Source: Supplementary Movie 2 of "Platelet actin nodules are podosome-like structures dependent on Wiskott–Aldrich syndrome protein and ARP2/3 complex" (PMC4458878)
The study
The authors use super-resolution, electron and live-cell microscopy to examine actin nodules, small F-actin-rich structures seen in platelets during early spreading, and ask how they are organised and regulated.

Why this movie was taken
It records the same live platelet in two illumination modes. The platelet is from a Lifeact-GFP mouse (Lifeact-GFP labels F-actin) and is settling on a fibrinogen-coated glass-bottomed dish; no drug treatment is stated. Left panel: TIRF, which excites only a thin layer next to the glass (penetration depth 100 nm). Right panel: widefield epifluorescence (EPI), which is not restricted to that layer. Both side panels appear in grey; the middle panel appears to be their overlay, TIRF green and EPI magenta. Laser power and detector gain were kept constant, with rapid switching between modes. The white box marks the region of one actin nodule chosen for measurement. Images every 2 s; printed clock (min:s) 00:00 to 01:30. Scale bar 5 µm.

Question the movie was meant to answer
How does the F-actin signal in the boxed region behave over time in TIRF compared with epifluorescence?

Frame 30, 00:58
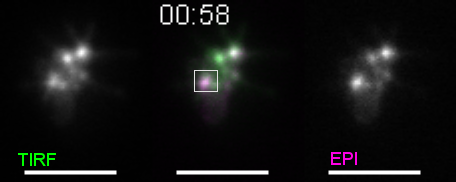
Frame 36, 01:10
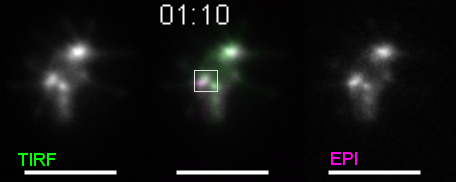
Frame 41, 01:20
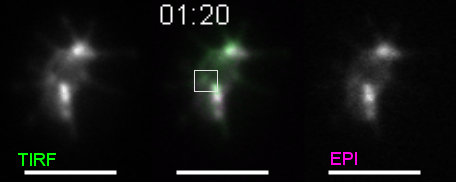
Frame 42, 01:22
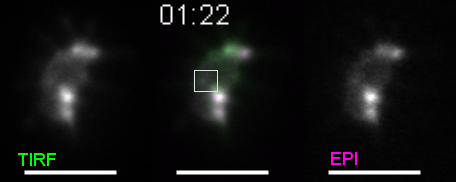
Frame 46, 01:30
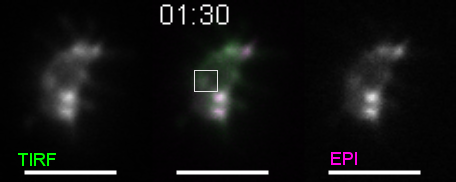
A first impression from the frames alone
Weak F-actin foci return together at two former focus sites. Seen: a flank focus is distinct around 00:38-00:46, weak but visible at 01:00-01:10, and faint after that. The boxed nodule is nearly gone by 01:20. At 01:30 TIRF shows a weak focus at each of these sites, with a dimmer centre between them. By eye each lies within about 0.2 µm of its predecessor. The notes mention only the boxed one. Inference: disassembly may leave a membrane or adhesion scaffold (for example integrin or WASp clusters) that can nucleate actin again, so a nodule site could outlive its actin. Simpler alternatives are that these are the edges of a thin rim seen in projection, or that some flank actin never fully left.

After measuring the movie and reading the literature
Two fading actin spots partly brighten again
In the last two to four seconds of one platelet's movie, two actin spots that had faded but never vanished brighten a little in about the same places, and this single brief event cannot show whether old sites are remembered.

The idea that a nodule site outlives its actin cannot be tested here: there is no adhesion label, the actin never fully leaves, and the file ends within one or two frames of the event. What can be checked is whether two old actin foci brighten again.

They do, modestly, at 2 of 2 sites in 1 platelet. Spot contrast at the boxed nodule falls from 68 at frame 34 to 9-10 at frames 42-44 and is 15-16 in the last two frames. The flank focus falls from about 32 to 5, then reaches 15 at frame 46. Measured against two-frame noise the rises are about 4.5 and 8 SD, and both appear in epifluorescence too, so movement towards the glass is not the whole cause. The last positions lie within 0.13 µm of the fading foci, though the boxed focus is 0.3-0.4 µm from its first position.

Several measurements count against a special event. A contrast maximum persists at both sites throughout, so nothing returns from absence. The box only regains its 01:20 level. Other places brighten in the same four seconds: four of six TIRF maxima of increase lie elsewhere, mostly at or beside the rod, and the box rise lies below the 97.5th percentile of the thin region. Only the flank rise is exceptional.

I asked whether sites are re-used in other movies. With other births of the same cell as the null, new foci fell within 0.25 µm of a site vacated 10-60 s earlier in 18 of 47 births in Movie 1's upper platelet (6.5 expected), 11 of 31 in Movie 3's untreated platelet (6.0 expected) and 2 of 15 in Movie 1's lower platelet (1.3 expected, chance). A stricter contrast test agrees for the first, is marginal for the lower platelet, and is at chance within 40 s for Movie 3. The null is biased low, events within a cell are not independent, and by eye several returns are neighbours or flicker. So one platelet of three shows re-use consistently, and fixed hot spots or tracking breaks could explain much of it.

The source paper plots one rise and fall of the boxed nodule over 40 s (Fig. 6e-f) and shows that nodules stay where they form (Supplementary Fig. 4). I found no mention of re-growth. In dendritic-cell podosomes, long-lived beta-2 integrin arrays host returning actin cores at about 17% of sites (PMC4179490). What is left is a small upward fluctuation of residual actin at fixed sites. Its cause is untested, and site memory in platelets remains only a lead.

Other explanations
(a) Fixed geometry, about 20%: both sites are bulges of the margin and a thin fibre passes near the flank. It can act together with the best explanation. For: all birth positions of the Movie 1 upper cell fall near vacated sites in 24-29% of cases, against 7-9% for random margin positions.
(b) Site memory in an actin-free scaffold, about 12%. For: in a hot-spot test using other births of the same cell as the null, births within 0.25 µm of a site vacated 10-60 s before were 18 of 47 against 6.5 expected (Movie 1 upper, p=0.0002), 11 of 31 against 6.0 (Movie 3 untreated, p=0.02) and 2 of 15 against 1.3 (Movie 1 lower, p=0.37). That null leaves out births of the recently vacated tracks themselves, so it is biased low. Same-site rebirth is commoner within 60 s than later in Movie 1 upper (22/202 against 25/551, p=0.003) but not significantly in the other two (p=0.18, 0.08). Against: here actin never left, and tracker breaks or slow drift of hot spots give the same pattern.
(c) Projection, defocus or display change, about 5%: whole-panel means are flat, but rod edges brighten too.
(d) Vertical approach only, about 2%: EPI rises too. (e) Noise, about 1%.

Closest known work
PMC4179490 (passages opened) is nearest: in dendritic-cell podosomes, beta-2 integrin arrays outlast actin cores, and 17±3% of sites (810 podosomes in six plaques) host the return of a core. Same: WASp-type actin cores re-forming at former sites. Differs: cell type, minutes rather than seconds, and an integrin label; here actin never fully leaves. Left as new: only a weak rebound at 2 sites in 1 platelet, plus an unverified excess of same-site births.
PMC4458878 (source, opened): nodules fixed in xy; no recurrence found.
PMC5274539 (passages opened): nodules form without cortactin and HS1; nothing found on site re-use.
PMC10202956 (opening of abstract only): podosome protrusion and retraction cycles.

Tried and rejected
Noise, global brightening and a TIRF-only effect rejected. Drift checked roughly on a fibre; no large shift. Exclusive brightening at the two sites rejected.
Recurrence tests: (1) margin-depth null: strong excess in Movie 1 upper and Movie 3, weaker in Movie 1 lower with p from 0.002 to 0.14 by setting. (2) Strict local-contrast test, 40 s: 22 of 33 against 8.3 expected (Movie 1 upper), 5 of 10 against 2.5 (lower, p=0.07), 5 of 17 against 4.9 (Movie 3, p=0.6). With 80 s: 23 of 33 against 13.2, 5 of 8 against 3.0 (p=0.12), 10 of 12 against 6.5 (p=0.004). (3) Hot-spot null, given under rivals. By eye several events are neighbours moving into the circle or flicker, so counts are upper bounds, and events within one cell are not independent, so p values are too small.
The CK666 panel was not analysed. My first version said no nodules form there; Supplementary Fig. 7c plots about one per cell, against about three in controls. Checks crashed, as did the Movie 3 part of a check.

